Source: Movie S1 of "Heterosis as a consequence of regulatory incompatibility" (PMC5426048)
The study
The authors mate two closely related budding yeasts, Saccharomyces cerevisiae and Saccharomyces paradoxus, and compare the growth, cell cycle and physiology of the hybrid with those of its two diploid parents. They also screen for single gene copies that affect growth of the hybrid.

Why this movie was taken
It is one of three live-cell movies, one for each parent and one for the hybrid, that go with the measurements of cell-cycle phases. This one shows the S. paradoxus parent; the text suggests it is the diploid (CBS432 background), but the caption does not say so. Log-phase cells were placed on a slab of 2% low-melt agarose with SD, a glucose-containing medium, and kept at 30 °C. There is one panel, in grey levels, which appears to be transmitted light; no fluorescent marker is mentioned. Images were taken every 5 min, and the printed clock (hours:minutes:seconds) runs from 00:00:00 to 12:45:00. No scale bar is given.

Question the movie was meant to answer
How do S. paradoxus cells bud, divide and arrange themselves as they grow, and what are the shapes and sizes of mothers and daughters?

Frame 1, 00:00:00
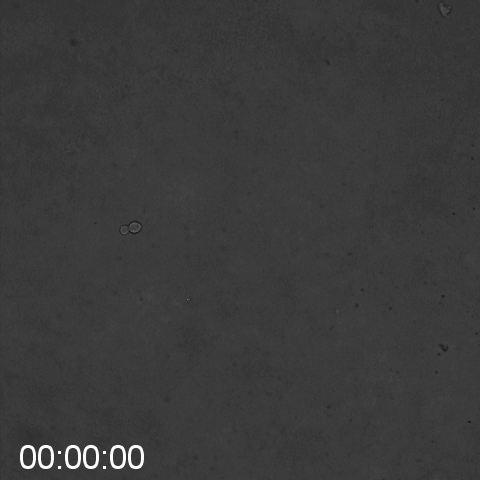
A single mother cell of *S. paradoxus* and the bud attached to it are the likely founders of the colony this movie will follow. Budding yeast grows asymmetrically. Late in G1, once the cell is large enough, Cdk1 with G1 cyclins triggers budding, and Cdc42 directs actin cables and secretion to one cortical site. New wall and membrane then go mostly into the bud while the mother changes little. The nucleus divides across the neck, which a septin ring marks, and a septum is laid down and later digested by daughter-specific enzymes. Because daughters are usually born smaller, they typically spend longer in G1 before budding. In other work, diploids bud from either pole and haploids next to the last division site, so bud positions here may hint at ploidy.

The mother is slightly oval, and the bud, rounder and roughly three-quarters of her width, sits at one end of her long axis across a tight neck. That size suggests S/G2 to mitosis, in keeping with a log-phase culture. Without a nuclear or septum marker, though, the pair could already have finished cytokinesis and simply not separated. The timing of the next buds should help decide, and glucose and open agarose leave ample room for growth.

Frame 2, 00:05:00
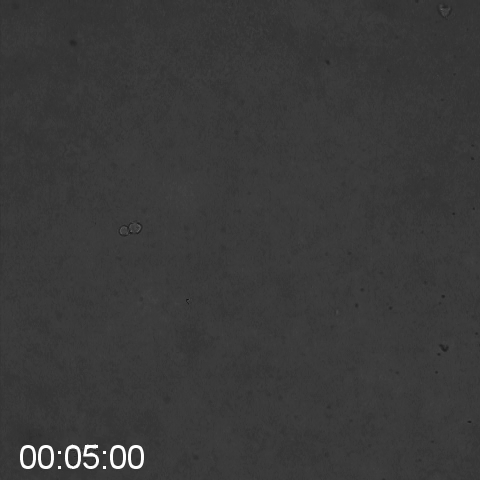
The mother and her bud stay joined at the same neck, and neither has started a new bud, so the pair shows no visible step in the cell cycle over these five minutes. That is expected: in glucose at 30 °C, budding yeasts of this group typically take about one and a half to two hours per cycle, so five minutes is only a few percent of one. The bud looks at most marginally larger, but a small focus change has altered the outlines of both cells, so I would not read this as measured growth.

Underneath, the bud is probably still adding wall and membrane, or the pair is passing through mitosis or septum formation, none of which this unlabelled view can show. The unchanged neck also leaves open whether cytokinesis has already happened, because sister cytoplasms can be sealed apart while their walls still hold together.

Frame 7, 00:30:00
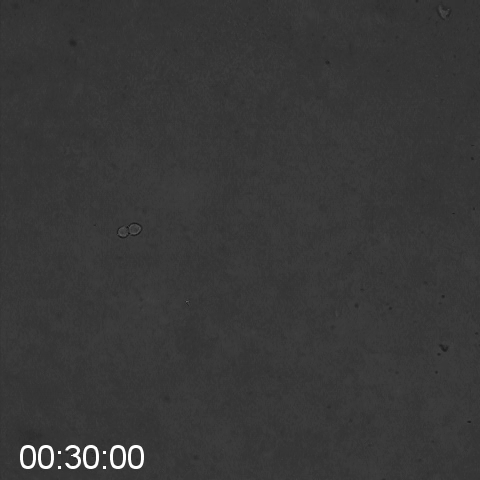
The bud has kept growing over these 25 minutes while the mother changed little, as expected while secretion is still directed into the bud. Measured along the pair's long axis, the bud lengthens by roughly a fifth, and it does so steadily through the intervening frames, whereas the mother's length shows only a small gain, close to the scatter between frames. Focus shifts make single frames unreliable, but the steady trend is unlikely to come from focus alone.

Neither cell has started a new bud, and the pair remains joined at the same tight neck. In well-fed budding yeast, mothers often rebud within roughly half an hour of cytokinesis, so a mother that had divided well before the movie began might have rebudded by now. Together with the bud's continued growth, that favours a pair that was still in its budded phase at the start. A lag after transfer to the agarose could equally delay rebudding.

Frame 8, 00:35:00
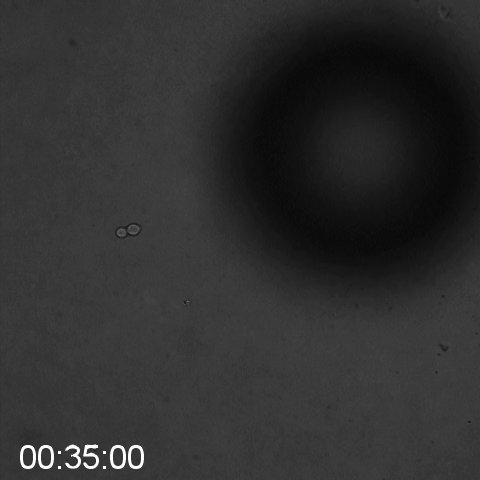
The mother and her bud show no visible step in the cell cycle over these five minutes: they remain joined end to end at the neck, and neither has started a new bud. The bud's outline looks slightly narrower and more distinct from the mother's, but focus has changed again. Its length along the pair's axis has not fallen, and a walled cell in steady medium would not be expected to shrink, so I read this neither as a loss of volume nor as separation, and the growth seen by 00:30 stands.

Mitosis, septum building or early G1 after division could all be under way unseen, and the continued absence of new buds does not separate these from a lag after transfer. The huge dark ring that has appeared is probably an out-of-focus bubble or droplet, not a cell, and the pair beside it shows no obvious response.

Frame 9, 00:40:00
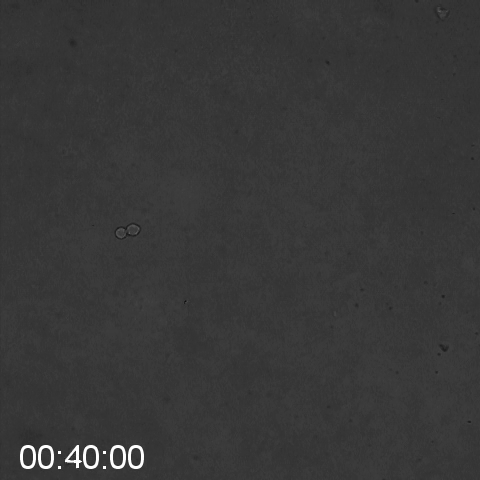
The mother and her bud again show no visible step in the cell cycle: they stay joined end to end at the tight neck, neither has a new bud, and the mother's oval shape is unchanged. The bud now has a clean, round outline about as wide as it looked at 30 minutes, which supports reading its apparent narrowing at 35 minutes as a focus effect. A round bud this close to the mother's size fits late, evenly spread wall growth, and also a daughter already sealed off by a septum, so the frame does not decide between them.

If the pair has divided, both cells are probably in G1, making proteins and adding volume until Cdk1 with G1 cyclins can trigger budding. The dark ring vanished within five minutes without displacing the pair, which supports a passing bubble or droplet rather than anything cellular.

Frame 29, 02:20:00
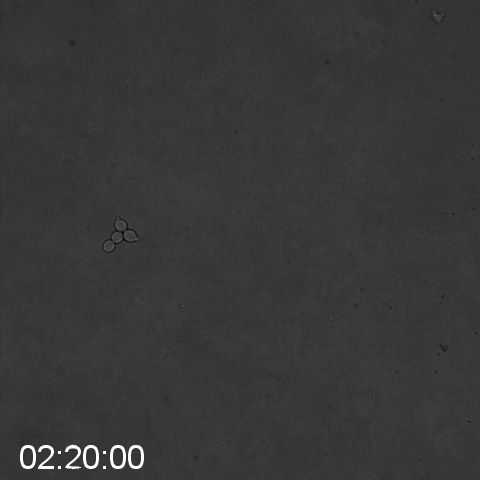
The founding mother and her daughter have each begun a new cycle and made a bud, so two cell bodies have become four. That shows the original pair had divided, or at least passed mitotic exit, before budding again. The first bud is faintly visible by 01:05, next to the founders' shared neck, and the second is a small tip by 01:10 on the daughter's far end. A cell makes one bud at a time, so the bud at the neck is most likely the mother's. The daughter therefore lagged by only about five minutes, probably because she was born nearly as large as her mother and needed little G1 growth.

A daughter budding opposite her birth site is typical of bipolar diploids and argues against the axial haploid pattern [PMC3577668], though one daughter is thin evidence. Both buds swelled to nearly parental size within about an hour, while the founders changed little.

The near-synchrony now repeats. A small point appears at the mother's far end at 02:15, and another at the far end of her upper daughter by 02:20. Both are probably new buds, although debris is possible. If so, the mother rebudded after about 70 minutes, and her daughter took no longer to bud for the first time.

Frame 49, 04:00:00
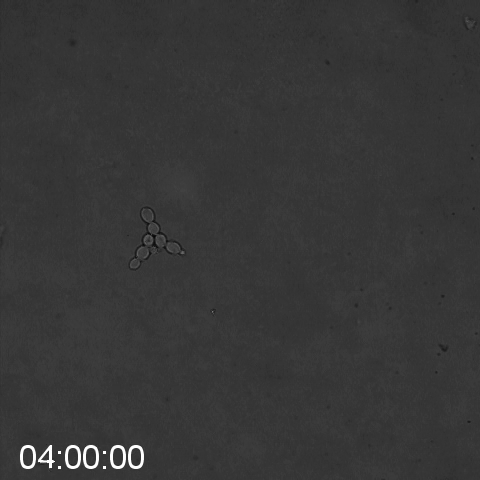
Every outer cell has now budded in turn, taking the colony from four clear bodies to seven. The point on the founding mother was a bud, not debris: it was round by 02:35 and nearly full-sized by 03:10. The point on the upper cell was a bud too, clear by 02:40. The lower cell shows a tip by 03:25, and a small tip on the mother's newest daughter at 03:50–04:00 probably starts another.

All three budded opposite their birth site, as the first daughter did. Landmark proteins that direct Cdc42 to the distal pole give this pattern in diploid daughters [PMC3577668], so diploidy looks more likely. With necks still holding, it builds three radiating arms. The outermost upper cell is oval and larger than its own mother, so size asymmetry is weak.

From their own emergence to their first bud, these cells took about 70, 95 and 135 minutes. The founders are slower in this interval. A bright spot at the first daughter's neck with the lower cell at 03:40 becomes a small body between the arms by 03:55. The lower cell already carries a bud, so this one is probably the first daughter's, about two and a half hours after her last. The founding mother has not clearly rebudded since 02:15.

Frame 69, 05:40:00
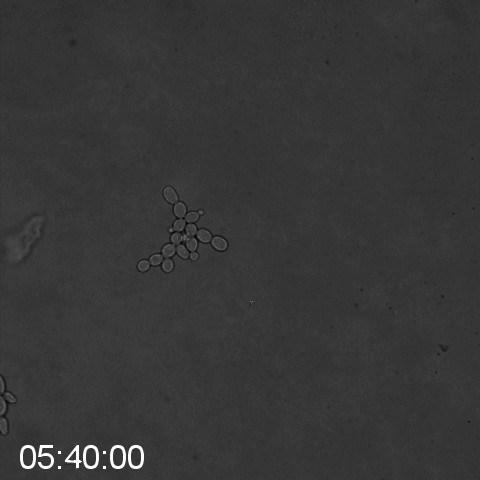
The colony has roughly doubled, from seven clear bodies to about fourteen large cells plus three small buds in 100 minutes, consistent with sustained growth in glucose. Mothers and daughters keep budding almost together. On the upper arm, the outermost cell buds distally by about 04:15 and her mother beside their shared neck by 04:20. On the lower arm, both start buds by 04:35: the daughter's at her far end, the other beside the neck and probably the mother's. In bipolar diploids, daughters favour the distal pole while mothers can use either pole [PMC3577668], so these pairs fit diploidy. Buds no more than five minutes apart also imply that the daughters had little extra G1 growth to do.

That lower daughter budded about 70 minutes after her own tip appeared, at the short end of the 70–135 minute range. The right-arm tip became a nearly full-sized oval cell, yet shows no bud of its own after 100 minutes, so timing varies between branches.

New buds fill the angles between the arms, including one from the founding mother from about 04:05, and have probably pushed the founders apart, while most necks hold. A bright body between the founders from about 05:25 is probably a bud growing out of the plane. Elongated cells at the edge belong to a neighbouring group brought in by drift of the field.

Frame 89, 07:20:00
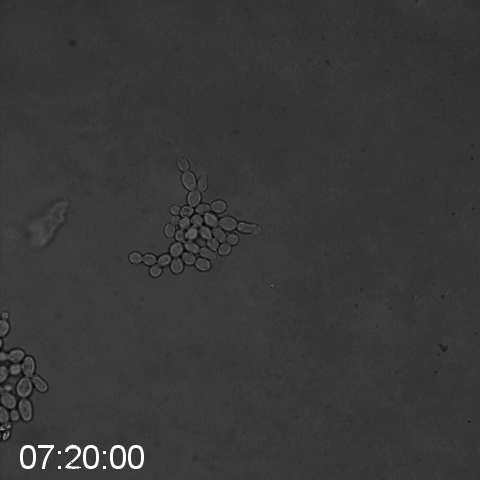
The colony has doubled again, from about 17 bodies, buds included, to about 34 in 100 minutes, so growth shows no sign of slowing in glucose.

The lower arm is the fastest. Its outermost cell has a distal bud by 06:10, and her mother buds beside their shared neck by 06:20. The older mother at the arm's base has probably rebudded by 06:15, pushing aside her previous daughter, who began a bud by 06:00. These cycles last roughly 80–105 minutes.

The other arms are slower. The right-arm tip finally buds distally by 06:20, and her mother beside their neck by 06:30. The two outer cells of the upper arm bud at 06:40 and 06:45. All four had gone about 140–160 minutes since their own emergence or last bud, yet each daughter still budded within about ten minutes of her mother. The tips were already large, so size alone probably did not set their G1. The buds they make are becoming distinctly elongated, most clearly the right-arm tip's, perhaps from prolonged polarised growth.

The neighbouring group shows elongation too. A bud there, small near 05:35, is slender and full-length by about 06:35 and then stops. Two shrunken, granular bodies at that group's edge by 06:55 are probably dead cells.

Crowding now packs the centre, while distal budding keeps the arms extending.

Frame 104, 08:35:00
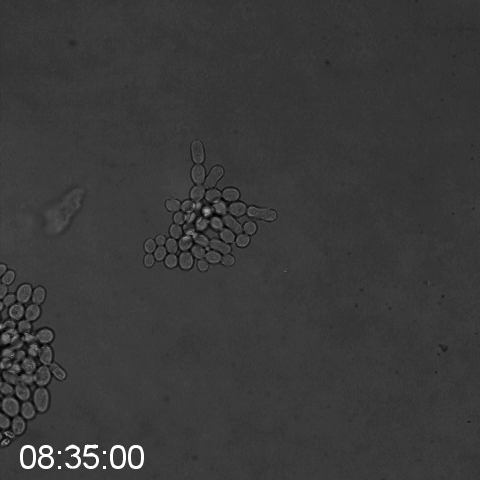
The colony keeps budding but is piling up. Visible bodies rise only from about 34 to around 40, while the bright, overlapping outlines at its centre, few at 07:20, multiply by 07:45 and spread. Growing cells confined by neighbours, and perhaps by holding necks, have probably been pushed out of plane, so this count now underestimates growth, though some slowing cannot be excluded.

On the lower arm, the tip cell starts a distal bud by 07:45, about 95 minutes after she emerged, and her mother rebuds beside their shared neck by 07:50, a cycle of about 95 minutes. This repeats the bipolar, nearly synchronous pattern seen earlier, and the arm has folded into a compact block.

The other arms lengthen differently: the buds begun near 06:45 have become a markedly elongated upper tip and a club-shaped side cell. The elongated right-arm bud still shows no lasting neck, so it remains one long body rather than a bud already carrying its own bud. Prolonged apical growth, perhaps from delayed mitotic-cyclin activity, is a plausible cause; crowding is less so at these free ends.

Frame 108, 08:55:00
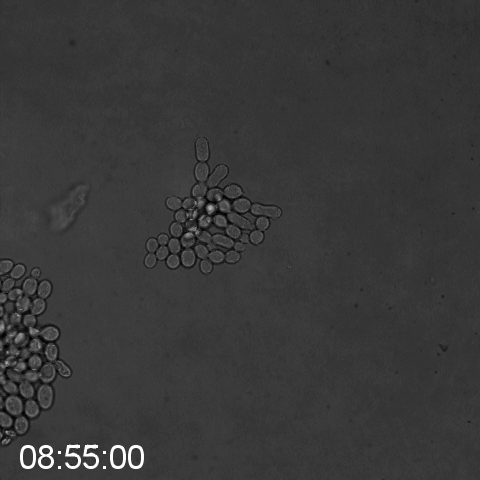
The colony is still budding, and growth inside it is now spreading its cells sideways as well as upward. Between the right and lower arms, two small bodies, probably new buds, fill gaps that were open at 08:35. An elongated interior cell presses outward, and the pair at that edge has moved about half a cell width away from its neighbours, beyond the drift of the field. Turgor-driven wall growth probably supplies the push.

The neighbouring colony gives the cleanest timing: an outer cell shows a faint tip at 08:40, and by 08:55 it is a distinct round bud roughly half its mother's width, with little visible change in the mother. That is the growth expected when Cdc42 and actin cables send secretion into the bud. It forms on the free outer side, though that cell's birth site is unknown.

The elongated upper and right tips lengthen little, so rapid apical growth may be over there. The compact lower arm shows no clear new buds, as expected so soon after its last round.

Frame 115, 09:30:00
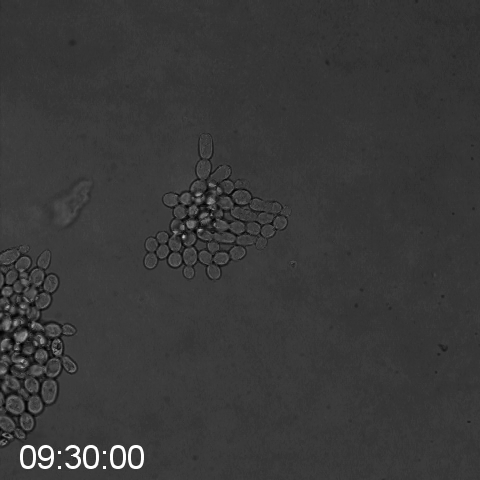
The yeast is still cycling, and in the neighbouring colony the elongated shape is forming during bud growth itself. The bud that was round at 08:55 becomes long and tapered by about 09:10. A second outer cell shows a tip by 09:10, a round knob by 09:20 and an elongated bud by 09:30. That fits Cdc42-directed secretion staying focused at the bud tip before mitotic cyclins spread it around the surface. Both buds face open agarose, so crowding is an unlikely cause.

Between two outer cells of that colony, one cell turns coarsely granular by 09:00 and stays so without visibly budding. Sudden, lasting cytoplasmic change suggests death, but an unlabelled view cannot exclude vacuolar stress.

In the main colony, a large cell below the packed centre makes a bud visible by 09:10 and round by 09:30. The elongated right-arm tip apparently now has a small distal bud, supporting the idea that her own elongation has ended. The outermost lower-arm pair has not visibly rebudded 90–105 minutes after its last buds.

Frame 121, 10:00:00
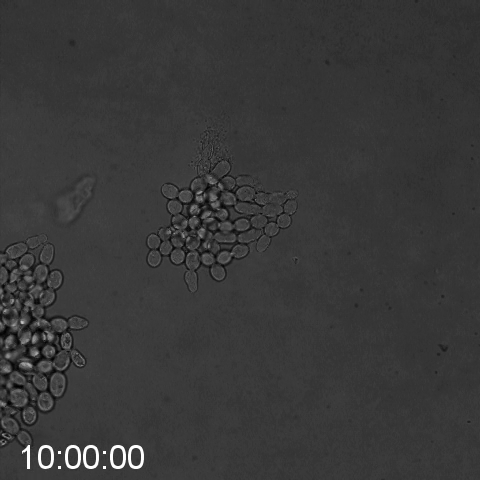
The two cells ending the upper arm have apparently lysed, so the main colony is now losing cells as well as adding them. The elongated tip cell and her oval neighbour are intact at 09:50, and by 09:55 a spray of granules, probably spilled cytoplasm, replaces both. Yeast turgor will burst a cell once its wall fails, perhaps here at a thin growing tip or at the neck. The tip cell began as the oval cell's bud at 06:45, and in the three hours since, neither has visibly budded again. Losing both within five minutes therefore suggests a pair that had stalled before separating its cytoplasm, although two separate failures or outside damage cannot be excluded.

The neighbouring colony's granular cell keeps its outline, so its change is not this kind of rupture. The slender body beside it is not a young bud: it reached this length more than three hours ago, has not budded since, and looks granular too, so it is probably an arrested daughter.

Elsewhere growth continues. The round bud below the packed centre becomes a long, tapered one, and a small knob at the neighbouring colony's edge elongates similarly. Both face open agarose, which supports prolonged apical growth rather than crowding.

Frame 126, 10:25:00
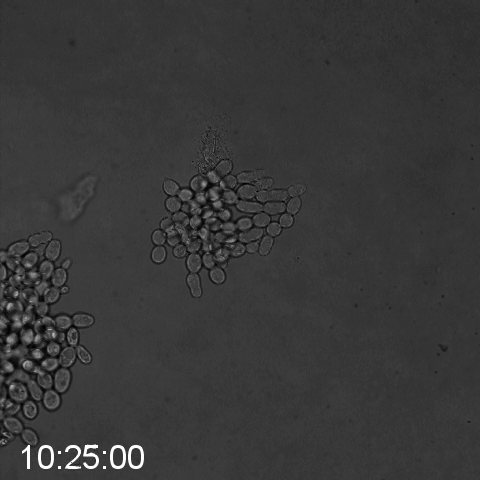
The yeast keeps starting buds, and some older buds are now broadening rather than only lengthening. In the neighbouring colony, one outer cell shows a knob by 10:10 that tapers by 10:25; another has a small knob by 10:20. The long bud below the main colony's packed centre is now club-shaped with a broad, rounded end, and the bud at the neighbouring colony's upper edge has also widened. That fits mitotic cyclins redirecting growth from tip to whole surface, so the elongation may be a prolonged apical phase, not a permanent change of form. The right-arm tip's small bud has enlarged, confirming that she rebudded.

Loss is probably continuing too. Between 10:15 and 10:20 a smooth cell inside the lower-left edge gives way to a smaller, crinkled body, specks appear at the colony's edge nearby, and the neighbours fall into new positions. Collapse of at least one cell fits best, although some neighbours may only have slipped out of plane.

On the upper-left edge, an oval cell draws out to a point by 10:15, which does not become a round bud by 10:25, unlike the knobs elsewhere. The granular cell and slender daughter remain intact and do not grow, consistent with death or arrest.

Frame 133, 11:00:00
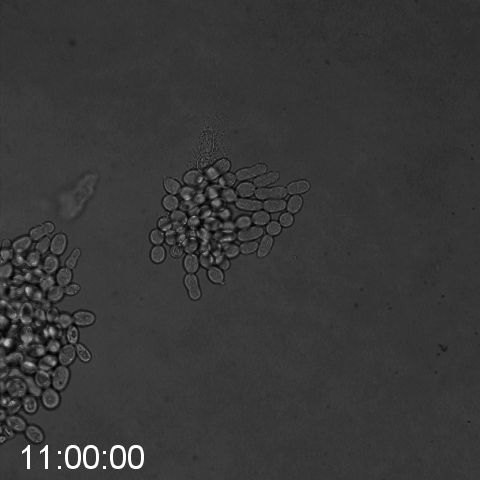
The yeast is still putting new growth mainly into buds, and two outer cells of the neighbouring colony show it best. The older tapered bud lengthens steadily, reaching about its mother's length by 11:00 while staying narrow and tapered toward its tip. The younger knob, small at 10:25, is rounded by 10:40 and then becomes pointed. Both mothers change little. Continued narrowing at the free end suggests secretion is still concentrated there, so these buds have probably not yet switched to growth over the whole surface.

In the main colony, the right-arm tip's bud has become a large, broad oval, and two cells beside it reach farther into open agarose. A cell below the packed centre shows a tiny point on its outer side by 11:00, probably a new bud. Its club-shaped neighbour enlarges only slightly and has no visible bud yet, consistent with late bud growth or a G1 pause.

The granular cell and slender bud still do not grow, strengthening death or arrest. The lysed pair leaves only debris, and no further rupture is evident.

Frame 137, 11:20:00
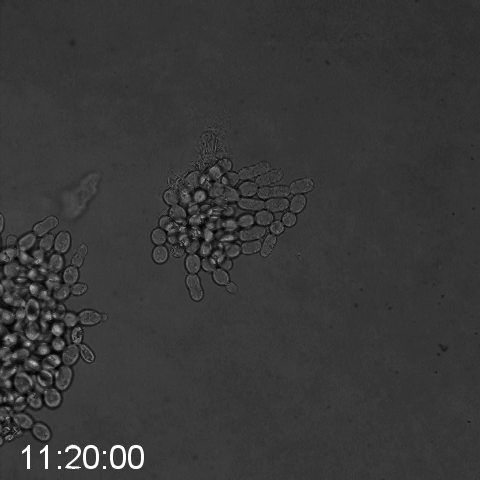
The yeast is starting new buds while losing another cell. On the main colony's upper-left edge, the cell that has ended in a small point since about 10:15 is intact at 11:05, gives way to a ragged patch of granules by 11:10, and her neighbours shift toward the gap. This is probably another lysis. The point had not grown for about 50 minutes, whereas buds elsewhere round up within ten, so it may have been a stalled bud or a weak patch of wall that turgor finally broke. The cell just below her shows a small tip by 11:10, probably a new bud, so the damage has not stopped her neighbour's cycle.

At the opposite edge, an elongated cell looks coarsely granular at 11:15 but less so by 11:20, so focus may contribute.

Budding remains quick elsewhere. The tiny point below the packed centre is now a distinct round bud, confirming a new cycle. In the neighbouring colony, an outer oval cell forms a tip by 11:10 and a small knob by 11:20, opposite her attachment to the colony. This fits polarised secretion at a distal site. The two tapered buds lengthen little, so their apical growth has probably slowed.

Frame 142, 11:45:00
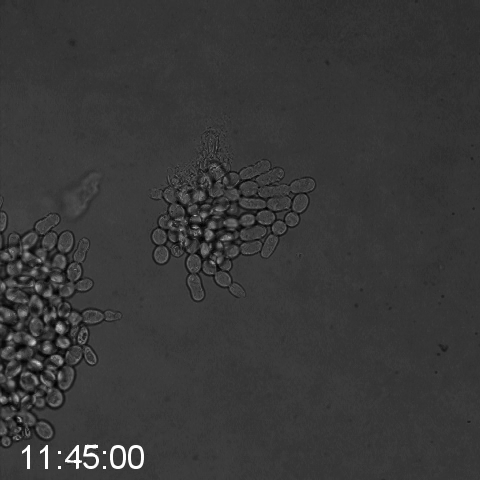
The yeast keeps polarising growth into new buds while losses spread along the main colony's damaged upper edge. In the neighbouring colony, the small distal knob becomes a narrow bud nearly as long as its mother within 25 minutes, and the round bud below the packed centre becomes tapered over the same period. This repeated round-to-long sequence fits secretion staying focused at the bud tip. The two older tapered buds look slightly fuller, perhaps the start of growth over the whole surface.

Beside the first lysis site, the rounded cells at the top edge give way to crinkled, granular material, most abruptly between 11:35 and 11:40, so at least one more has probably ruptured. Clustered losses suggest shared stress or damage passed between attached cells, but the cause is unknown. On the upper-left edge, the tip seen at 11:10 has become a small rounded body, confirming a bud right beside the lysed cell.

The elongated cell that looked granular at 11:15 is smooth from 11:25, so her granularity was reversible or a focus effect. The neighbouring colony's granular cell and slender daughter remain unchanged.

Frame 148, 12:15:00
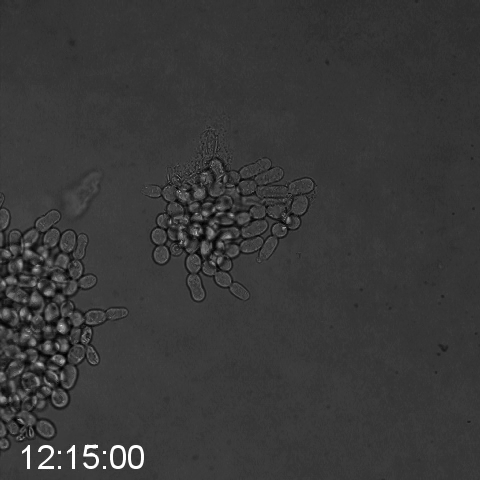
The yeast is still building buds, and another rupture site has opened on the right side of the main colony. Specks appear among the cells of that arm by about 12:00. Between 12:05 and 12:10 the elongated cells in its middle lose their firm outlines, one turns coarsely granular, and granules lie outside the arm's tip; at least one cell has probably lysed. This is away from the damaged upper edge, so spreading from the first site does not easily explain it, and a weakness shared across the colony is more plausible.

The growing buds are filling out. In the neighbouring colony, the narrow distal bud lengthens and gains a blunt, broader end, and an older tapered bud is now a plump oval. The bud below the packed centre also widens. That supports a late switch from tip to whole-surface growth. The upper-left body is now clearly an elongated bud. An elongated lower-right cell shows a tiny point, perhaps a new bud.

A cell beside the upper debris still has a firm, rounded outline, so not every cell there has burst, though an outline does not prove it is alive. The neighbouring colony's granular cell and slender daughter remain unchanged.

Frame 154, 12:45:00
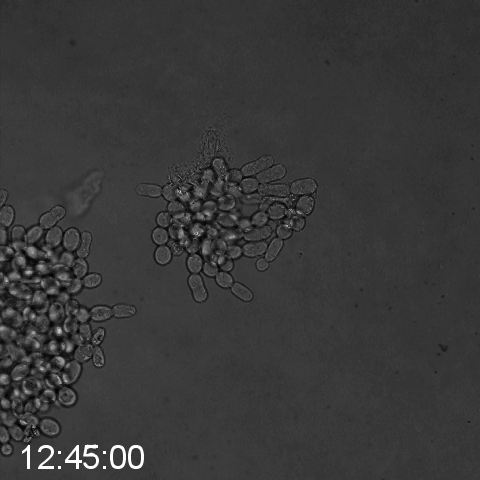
The yeast is still starting and enlarging buds as the movie ends, while more cells deteriorate. The tiny point on the main colony's elongated lower-right cell is now a distinct round bud, confirming a new cycle at that cell's free end, and the elongated upper-left bud is longer. The neighbouring colony's narrow distal bud becomes fuller and blunt-ended, further support for late growth over the whole surface. The club-shaped cell below the packed centre still shows no bud, so her pause continues.

The neighbouring colony's granular cell and slender daughter move outward without growing, probably pushed by growth behind them. The larger cell attached to that daughter, probably her mother, turns granular by 12:45, so trouble may extend to related cells, although focus could contribute. The crinkled body at the main colony's lower-left edge is the remnant of the cell that collapsed at 10:20; it becomes more irregular but is not a new loss, and the two smooth cells beside it stay intact without budding. On the damaged right arm, some cells keep firm outlines, so losses remain patchy. Their cause is unresolved.

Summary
*S. paradoxus* grows by directing new wall and membrane into a bud while the mother changes little, then dividing at the neck. Unlabelled cells do not show nuclei or septa, so I timed cycles from bud emergence. The founding pair (00:00) made its next buds at about 01:05 and 01:10. Visible bodies then rose from seven at 04:00 to about 17 at 05:40 and 34 at 07:20, small buds included. Intervals from emergence or last bud to the next ranged from about 70 to 160 minutes, often near 100. Daughters usually budded opposite their birth site and necks held, so the colony grew as radiating arms (04:00). Mothers also rebudded beside shared necks, filling the angles.

From about 05:25 some central cells grew out of plane, and after 07:45 counts no longer measured growth. Elongated buds formed from about 06:00 onward; several later ones went from round to long, then broadened, probably a prolonged apical phase. Two cells lysed between 09:50 and 09:55, with further probable losses by 10:20, 11:10, 11:40 and 12:10. Budding continued to 12:45.

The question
The movie answers this partly. Mother and daughter divide almost symmetrically in time: in most pairs I could follow to 08:00, they started their next buds within about 15 minutes of each other (01:05–01:10, 02:15–02:20, 04:15–04:35, 06:40–06:45, 07:45–07:50). In the companion *S. cerevisiae* movie, the founding daughter budded about an hour after her mother. Daughters often bud distally, mothers also bud beside existing necks, and attached cells form branched chains that later pack and pile up. This bipolar pattern fits a diploid [PMC3577668] but does not prove ploidy. Division itself is only inferred from rebudding.

Early mothers and daughters are round to oval, and full-grown daughters approach or sometimes exceed their mothers' size, which fits the short daughter delay. Later edge cells range from oval to long and club-shaped. Without a scale bar, sizes are only relative; overlap hides the centre, and one main colony cannot show what is typical of the parent.

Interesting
1. Cells became longer as the colony grew, even facing open agarose. In the main colony, the first long buds came from outer cells that had waited about 140–160 minutes to bud. This could reflect delayed mitotic-cyclin activity, or a filamentous-type response to changing nutrients. The elongation is clear, the cause a guess. Refreshing medium by perfusion, with septin and Clb2 reporters, would test it.

2. Cells burst while others nearby kept budding. The first two to burst were a mother and daughter that had not budded for three hours, so a stalled, unseparated pair is possible; weak walls or imaging stress could also explain the losses. I am confident of the 09:55 rupture, less so of later sites. The companion movies end at 08:00 and 04:55, before this stage, so they cannot show whether it is specific to *S. paradoxus*. Osmotic support such as sorbitol, propidium iodide, and varied light exposure would help.

3. Timing differed between branches more than between mother and daughter: lower-arm cells rebudded after about 70–105 minutes, while outer cells of the upper and right arms took about 140–160 in the same period, yet each mother and daughter budded nearly together. Shared inheritance of G1 regulators is possible, but so is slow mitosis in the whole branch. A few lineages are thin evidence. Whi5 and septin reporters, followed across many lineages, would locate the delay.

